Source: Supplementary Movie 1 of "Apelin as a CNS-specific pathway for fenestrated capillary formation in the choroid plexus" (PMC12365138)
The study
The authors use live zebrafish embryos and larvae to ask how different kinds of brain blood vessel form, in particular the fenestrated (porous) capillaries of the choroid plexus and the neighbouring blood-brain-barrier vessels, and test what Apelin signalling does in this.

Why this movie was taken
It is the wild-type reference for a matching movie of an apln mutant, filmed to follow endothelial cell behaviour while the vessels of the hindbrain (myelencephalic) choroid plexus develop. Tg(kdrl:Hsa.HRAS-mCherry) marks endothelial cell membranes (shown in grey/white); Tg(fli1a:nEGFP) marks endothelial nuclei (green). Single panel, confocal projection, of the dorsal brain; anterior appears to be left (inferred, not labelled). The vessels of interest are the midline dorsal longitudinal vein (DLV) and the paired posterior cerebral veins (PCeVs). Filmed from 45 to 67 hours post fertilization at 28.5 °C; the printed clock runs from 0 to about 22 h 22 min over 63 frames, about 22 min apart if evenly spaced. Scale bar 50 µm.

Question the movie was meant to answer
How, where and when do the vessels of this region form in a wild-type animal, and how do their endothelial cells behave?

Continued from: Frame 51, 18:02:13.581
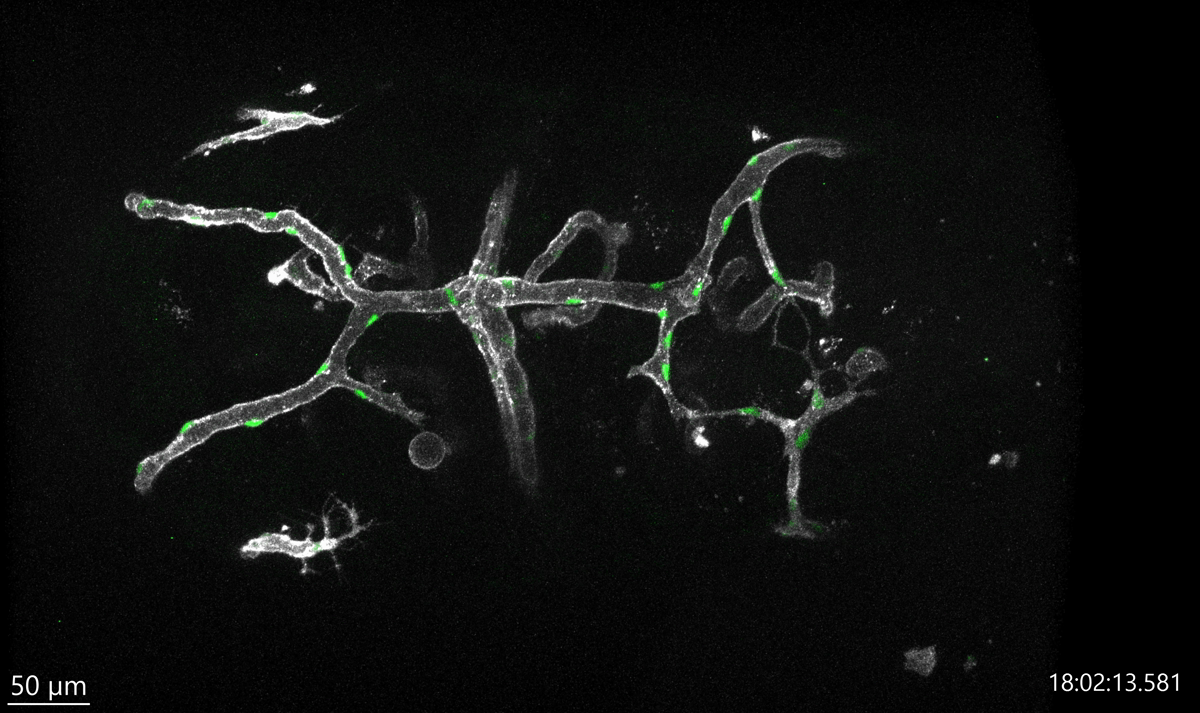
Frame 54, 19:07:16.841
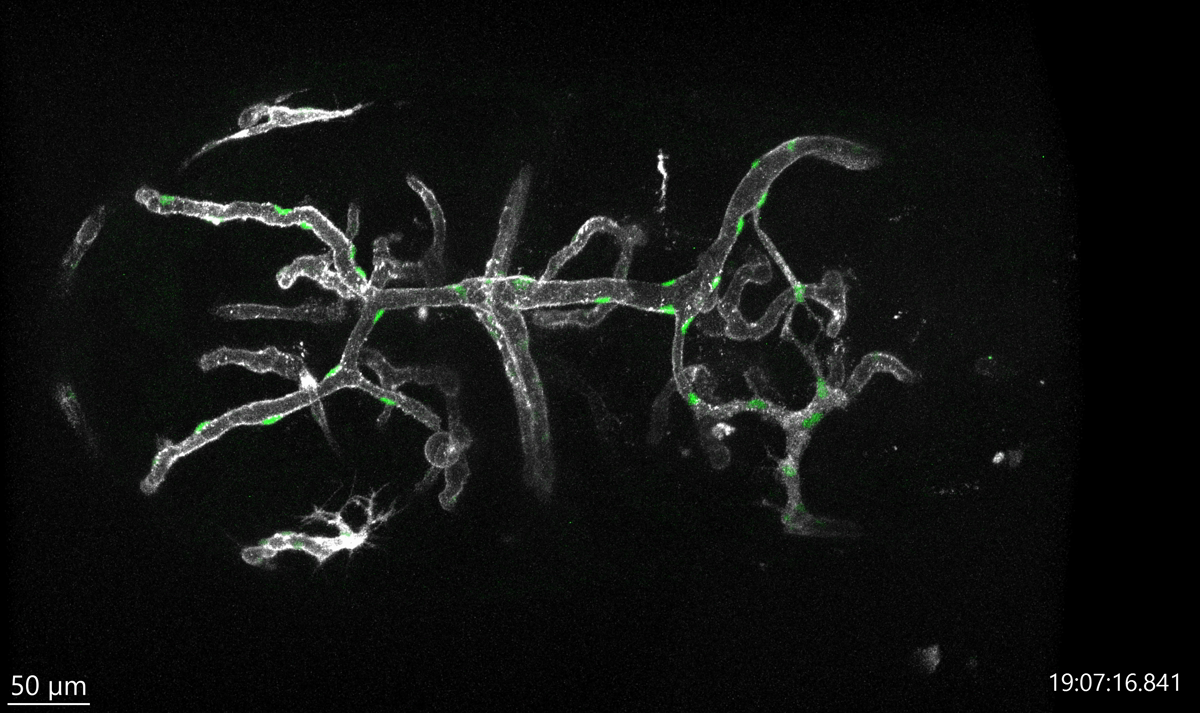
The DLV's second lateral connection is following the first, so the network is closing into a ring. The opposite-side strand thickens, with paired membrane outlines suggesting a lumen starting near the partner sprout, although the arm nearest the DLV stays narrow. That arm loses its spiky side process as one nucleus slides outward to its bend and another shifts toward the DLV. The cells are probably spreading along the bridge rather than dividing. Fine processes joining the two sides behind the fork consolidate into one main strand, which splits in two near the first side's branch; this supports a real cross-link. The first connection keeps widening, so its lumen is stable.

The anterior spur regains an even, parallel-walled shape and reaches the rounded end of a tube that has risen beside it, possibly a new connection or overlap in depth; this revives the lumen reading. The sprout lateral to that vein expands its filopodia and carries faint nuclei, supporting endothelial identity.

Many smooth tubes appear together across the brain within about 40 minutes without tip cells, so most are probably deeper vessels, largely central arteries, entering the imaged volume, not new growth.

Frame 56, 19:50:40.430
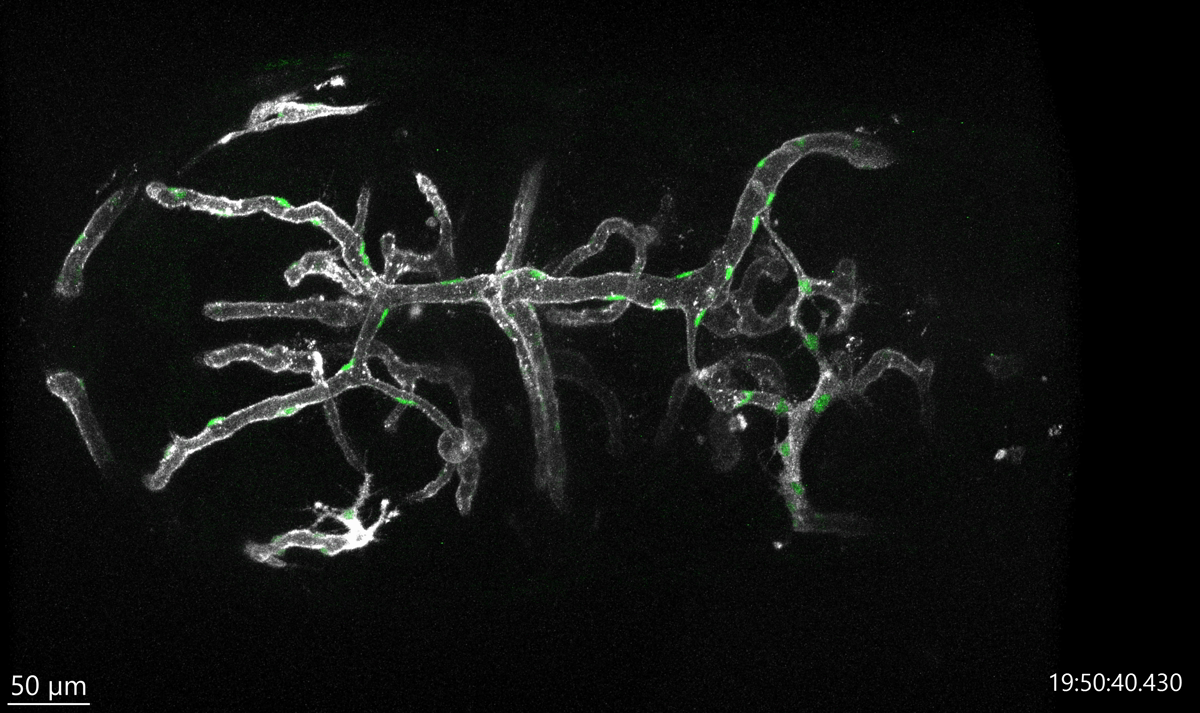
The posterior ring is being rearranged by endothelial cells moving along links they have already made. On the second lateral connection, the nucleus at the bend slides about 30 µm into the partner sprout, while the next nucleus shifts the same way. The bend is left without a nucleus, and the segment nearest the DLV stays narrow, so this link still lags behind the wide first one. Another nucleus leaves the partner sprout's junction and enters the cross-link, where a small loop now stands out between two nuclei. The cross-link is therefore probably becoming a cellular vessel, although no flow is visible.

Farther anterior, the lateral sprout trades many fine filopodia for fewer, thicker processes. A nucleus settles at its branching base as one process reaches the tip of a thin vessel extending from beneath the anterior vein. They appear to touch by 19:50, probably another anastomosis, though overlap in depth is possible.

The anterior spur thins but still reaches the rounded tube. Smooth tubes at the anterior margin are probably still coming into the imaged volume.

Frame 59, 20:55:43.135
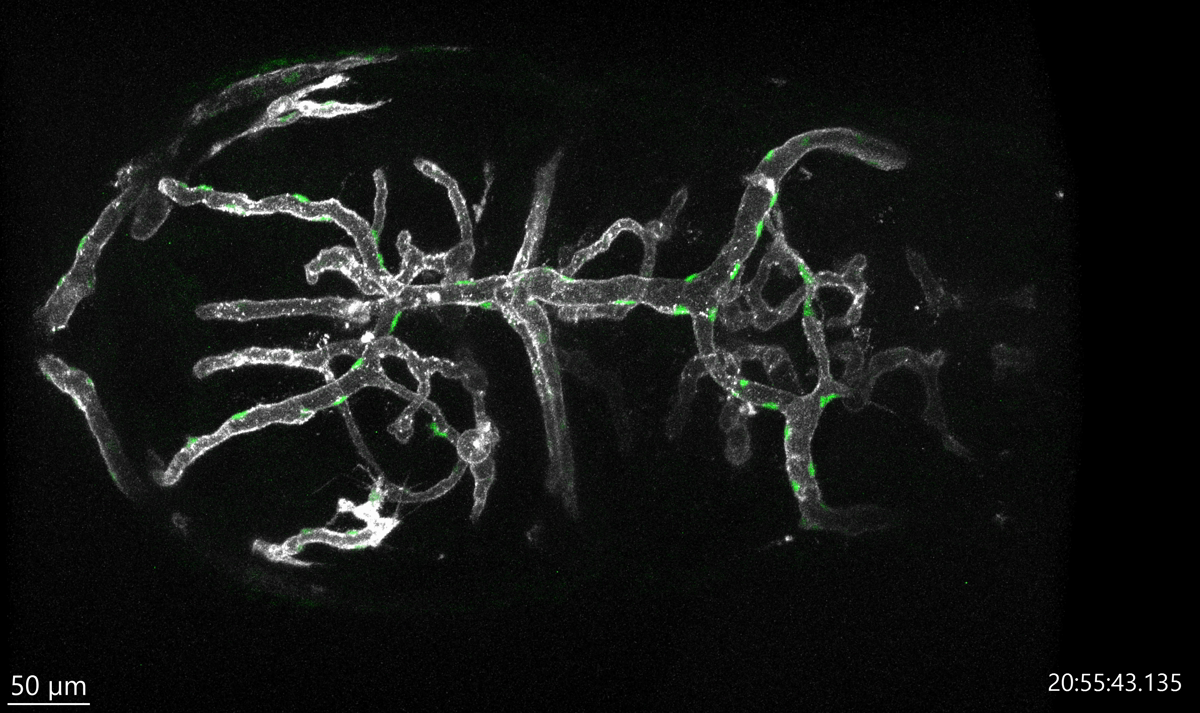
The posterior ring is opening into tubes, as the second lateral connection and the cross-link both inflate. The segment nearest the DLV, thin at 19:50, at least doubles in width by 20:55, with paired membrane outlines now continuous into the partner vessel. That vessel also widens and loses its filopodia. Its cells have probably stopped exploring and joined their lumens, perhaps under pressure from one end, though flow is not visible. In the cross-link, most of the length becomes an evenly walled tube by 20:12 as the posterior nucleus slides roughly 20 µm toward the first side. The small loop is not yet closed: one of its two strands thins to a filament and lies alongside the tube, leaving only a slit by 20:55, so the cells probably keep one path and give up the other. Two DLV links, one to each side, support the PCeV reading without proving it.

Farther anterior, a thin process from the rounded tube curves outward and reaches the filopodial sprout by 20:34. This probable second contact there would make the sprout a junction for two vessels. The spur's nucleus moves toward the rounded tube and becomes ragged; it remains a single nucleus, so division is unlikely and reshaping or damage are the alternatives.

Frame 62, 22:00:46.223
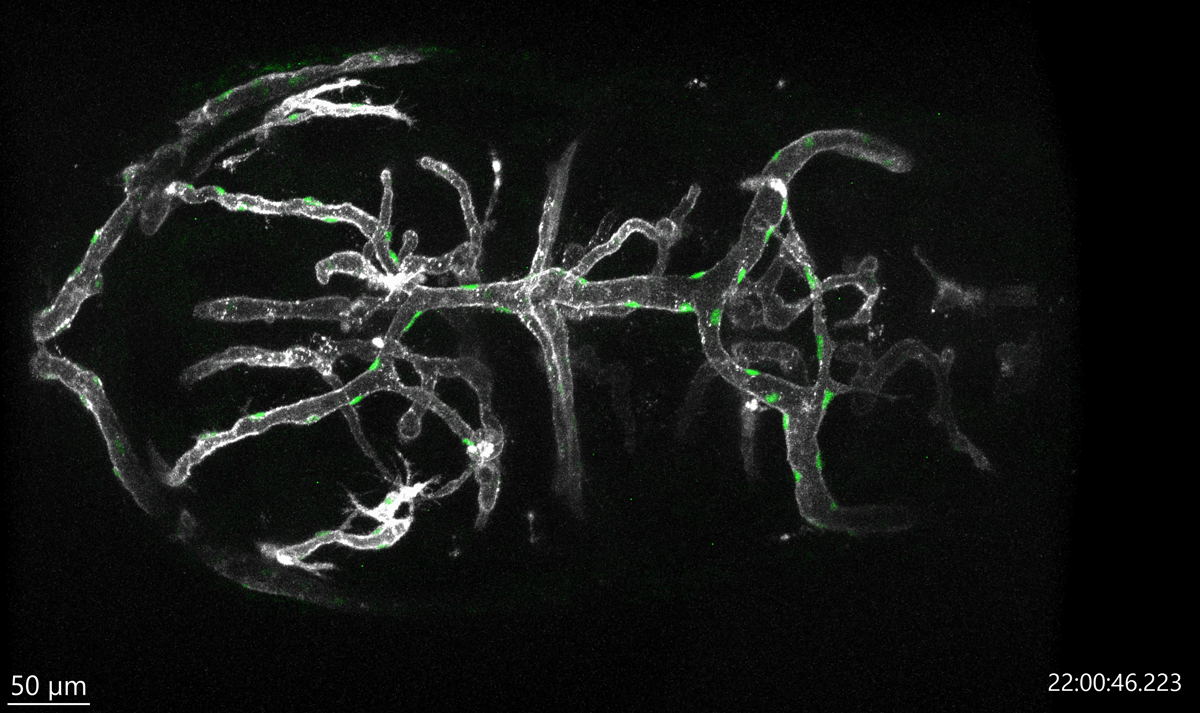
The posterior ring has moved from making connections to maturing them: all three of its links persist as tubes, and their contours smooth out. The second DLV link becomes a broad, even curve into its partner vessel, consistent with a lumen held open by pressure, though flow is not visible. In the cross-link, the last slit beside the tube is gone by 21:39, leaving a single path. Cells still move within the finished vessel, as a nucleus slides roughly 20 µm along the cross-link toward the second side.

Anteriorly, assembly is still under way. The spur thickens between paired walls; its nucleus stretches along the curved wall at 21:17, compacts by 21:39 and moves against the rounded tube, so its earlier ragged look was probably reshaping during migration, not division or damage. This supports a real connection. The filopodial sprout advances toward that tube, and the curved process joining them shortens and straightens, perhaps pulled taut or absorbed by the sprout. The sprout keeps its filopodia, so it is still exploring. Beside the opposite anterior vein, the other sprout lengthens roughly 15 µm, still without a partner.

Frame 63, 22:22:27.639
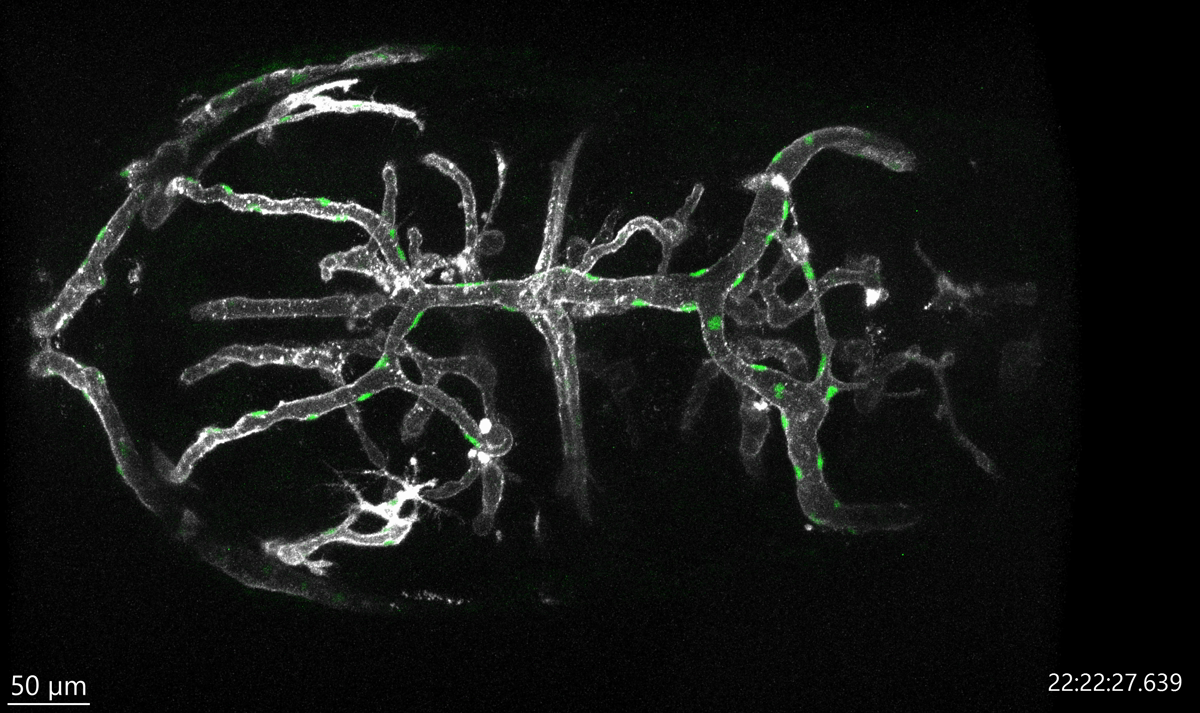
At about 67 hpf, the posterior ring is holding its shape while the anterior network is still exploring. The DLV, both lateral links and the cross-link keep their open, even outlines, although the cross-link remains slimmer. One nucleus slides about 10 µm farther along it toward the second side, so cells still shift within established walls.

Anteriorly, the filopodial sprout fans out more and longer processes, probably still sampling guidance cues, while its link to the rounded tube persists. The thin vessel beneath the anterior vein widens toward a blunt end, suggesting a lumen near the sprout. However, only a filopodium seems to reach it, so the earlier contact is not yet a secure anastomosis. The spur's nucleus stretches along the wall again, supporting reshaping. Bright membrane beside the rounded tube separates into rounded bodies without nuclear signal, possibly shed membrane.

Overall, DLV outgrowth preceded bilateral joining and lumen opening; these markers cannot show fenestration.

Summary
Endothelial cells vascularise the hindbrain roof by sprouting from existing veins, joining separate sprouts and opening lumens through them. At 45 hpf (0:00) the veins met in a midline hub, from which a filopodia-bearing sprout, probably the DLV, pointed posteriorly. Its founding cell probably divided within 45 minutes, giving a leading and a following cell. Over about 8 h it advanced as a collective while a lumen followed, taking in cells from the hub wall and a neighbouring sprout. From about 7 h its front forked and then nearly stopped. Lateral sprouts, probably PCeV precursors, appeared on both sides by 11:32; a cell in one probably divided at 14:03. The first made contact by about 13 h and widened into a tube from 17:18; the second joined by 17:18 and widened by 20:55. A cross-link closed a posterior ring, which kept its shape to 67 hpf (22:22). Nuclei slid along the walls throughout, so migration and reshaping probably supplied most cells, with a few divisions adding to them. Meanwhile, anterior sprouts were still exploring.

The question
The movie answers this partly. It shows clearly how the DLV forms: posterior sprouting from the hub (0:00 to 8:39), forking, then stepwise anastomosis with two lateral sprouts near its front (first contact by about 13 h, second by 17:18) and a tubular ring by 22:22. Its cells lead with filopodia, follow collectively, slide along links and stop exploring once joined. It answers less well where the lateral vessels come from: their origins lie below the imaged volume, and their PCeV identity is inferred from position, though it fits fate mapping of the DLV to the middle cerebral vein and of the PCeV to a deep lateral vein junction (PMC13078597). In the matching apln mutant film no DLV sprout or lateral link to the midline appears by 67 hpf, while deep central-artery-like vessels do, so Apelin is probably needed for this growth; each film is one animal. Flow and fenestrations cannot be judged from these markers.

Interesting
1. Small openings at the hub (gone by 5:24), DLV base (by 10:27) and fork (by 17:40) all closed, and the cross-link's loop ended as one tube. Neighbouring cells may form loops and then merge them, perhaps by fusing lumens or pruning one strand, as the thinning filament in the cross-link suggests. The hub gap may instead be the space between two vessels coming together. Imaging VE-cadherin and blood flow together, then blocking flow, would test it.

2. The two lateral links took similar times from first contact to tube, roughly four and a half hours and three and a half hours, although they began about four hours apart. This suggests that contact starts an anastomosis programme that runs at its own pace; in the zebrafish trunk it takes four to six hours (PMC8380458). Confidence is low with one animal. Compare both sides in many embryos, with labelled plasma and stopped hearts.

3. Anterior sprouts stayed bright and filopodial beside smooth tubes. They may be pre-flow vessels exposed to a strong local cue, possibly VEGF. Filopodial activity is clear, but the cause is a guess, and signal differences may reflect depth. A VEGF-signalling reporter and brief receptor inhibition would test it.

